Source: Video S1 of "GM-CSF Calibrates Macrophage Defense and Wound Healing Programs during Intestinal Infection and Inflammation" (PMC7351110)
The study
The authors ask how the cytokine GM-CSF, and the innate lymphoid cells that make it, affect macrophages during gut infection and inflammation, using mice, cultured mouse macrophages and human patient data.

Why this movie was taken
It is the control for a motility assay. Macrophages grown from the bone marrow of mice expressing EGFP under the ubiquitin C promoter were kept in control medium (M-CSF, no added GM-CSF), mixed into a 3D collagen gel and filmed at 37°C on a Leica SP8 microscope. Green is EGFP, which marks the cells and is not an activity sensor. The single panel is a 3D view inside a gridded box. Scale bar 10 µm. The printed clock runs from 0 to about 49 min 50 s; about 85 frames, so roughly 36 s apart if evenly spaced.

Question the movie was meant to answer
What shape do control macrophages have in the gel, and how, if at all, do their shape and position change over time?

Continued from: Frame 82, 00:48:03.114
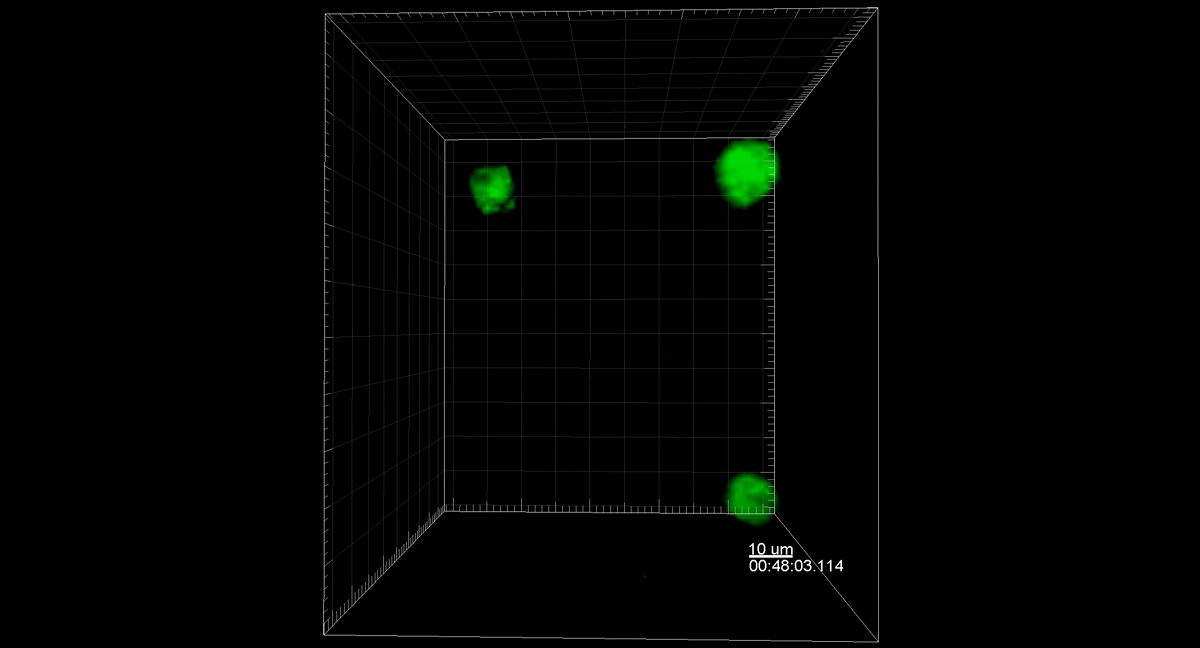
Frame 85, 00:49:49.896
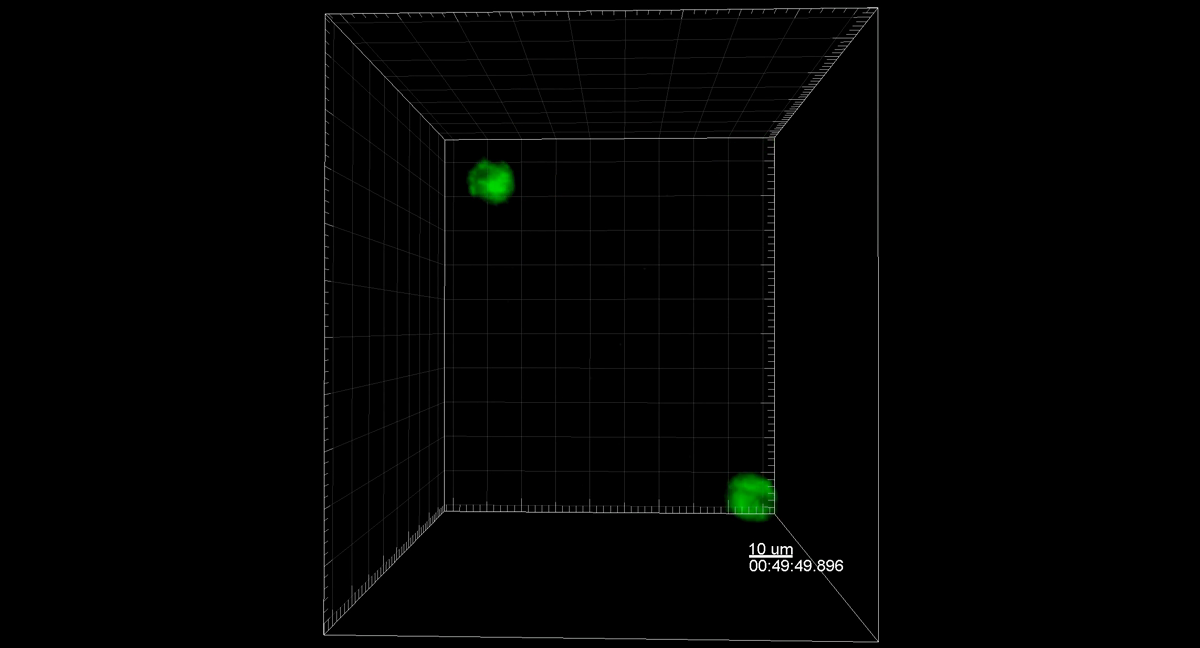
The brighter macrophage of the former close pair withdraws its longest-held active margin and rounds up again. The ragged side facing the lone cell shrinks by 48 min 39 s, and the cell is compact by 49 min 14 s. Its body ends about 1.5 µm further from the lone cell, which hardly moves, so the preceding shift toward that side was reshaping rather than lasting traction.

The large macrophage stays bright and rounded through 49 min 14 s, then is entirely absent at the final time point, with no prior fading or debris. It has moved furthest in most of the shared jumps and so probably lies nearest the viewer, and the two cells that remain probably lie deeper. An incomplete last image stack missing its near part is therefore the likeliest cause; sudden lysis is less likely but not excluded. The dim cell's slow, speckled loss was different, and fits EGFP leaking from one unhealthy cell better than drift.

Overall, these control macrophages stay mostly round. One repeatedly makes short protrusions without stable polarity or clear migration, probably because adhesion to collagen is weak and cortical tension restores its shape. With so few cells, the effect of GM-CSF can be judged only against the treated movie.

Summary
Macrophages move through collagen when protrusions grip the matrix and contraction pulls the body forward. These control cells rarely got past the first step. At 0 min, four compact macrophages, about 10 to 16 µm across, showed no lasting front or rear. One repeatedly extended points, lobes and fingers about 1 to 3 µm long, then withdrew them, often within 36 s. It swelled toward the lone cell at 8 min 18 s, formed a lobe near its dim neighbour at 19 min 35 s, leaned about 1.5 µm toward the large cell by 43 min 18 s, and was compact again by 49 min 14 s. Weak adhesion and cortical tension probably explain the withdrawal, but neither was measured. The large and lone macrophages stayed mostly round, with brief edge bumps and, in the large cell, one thin spike at 26 min 42 s. Shared shifts of about 1 µm went back and forth, which fits movement of gel or stage. The dim cell faded steadily, to half its signal by about 14 min, and was undetectable by 23 min 44 s. The large cell was absent only at 49 min 50 s, probably because of an incomplete image stack.

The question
The movie answers the question partly. The control macrophages seen here are compact and mostly round, and the bright ones keep their places to within about 1 to 2 µm for about 50 minutes. The times 0, 8 min 18 s, 19 min 35 s and 37 min 58 s show this for the bright cells; at 49 min 50 s it holds for the two still visible. One cell changes shape repeatedly, but its small body shifts reverse or look like reshaping, so there is no clear migration. Four cells, one of them lost early, cannot represent the population, and movement in depth is hard to judge from one view. The movie alone cannot show what GM-CSF does.

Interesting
First, one macrophage probes constantly while two stay nearly smooth. This could reflect differences in maturation, adhesion or local collagen. I am confident of the difference, not its cause; tracking many cells with labelled collagen and integrin staining would test it.

Second, its active site changes side yet sometimes persists, as from 18 min 59 s to about 21 min 21 s and from 46 min 16 s to 48 min 39 s. From about 34 min its body also keeps one EGFP-poor side, facing away from the lone cell, while the protrusions keep moving. Short-lived polarity signals that fail without adhesion could explain the first pattern, and a vacuole or thinner region the second. I am moderately confident of both patterns. Imaging F-actin, membrane and a Rac or PI3K reporter, with Arp2/3 or myosin inhibition, would separate ruffles from blebs and test the signal.

Third, the dim macrophage fades to nothing while the others keep at least four fifths of their signal, so general bleaching cannot explain it. Its last specks still span most of its former width, and the lone cell, probably at a similar depth, stays bright; both argue against drift out of the imaged volume. EGFP leakage from a dying cell is the likelier cause, with moderate confidence. A viability dye and deeper stacks would decide.

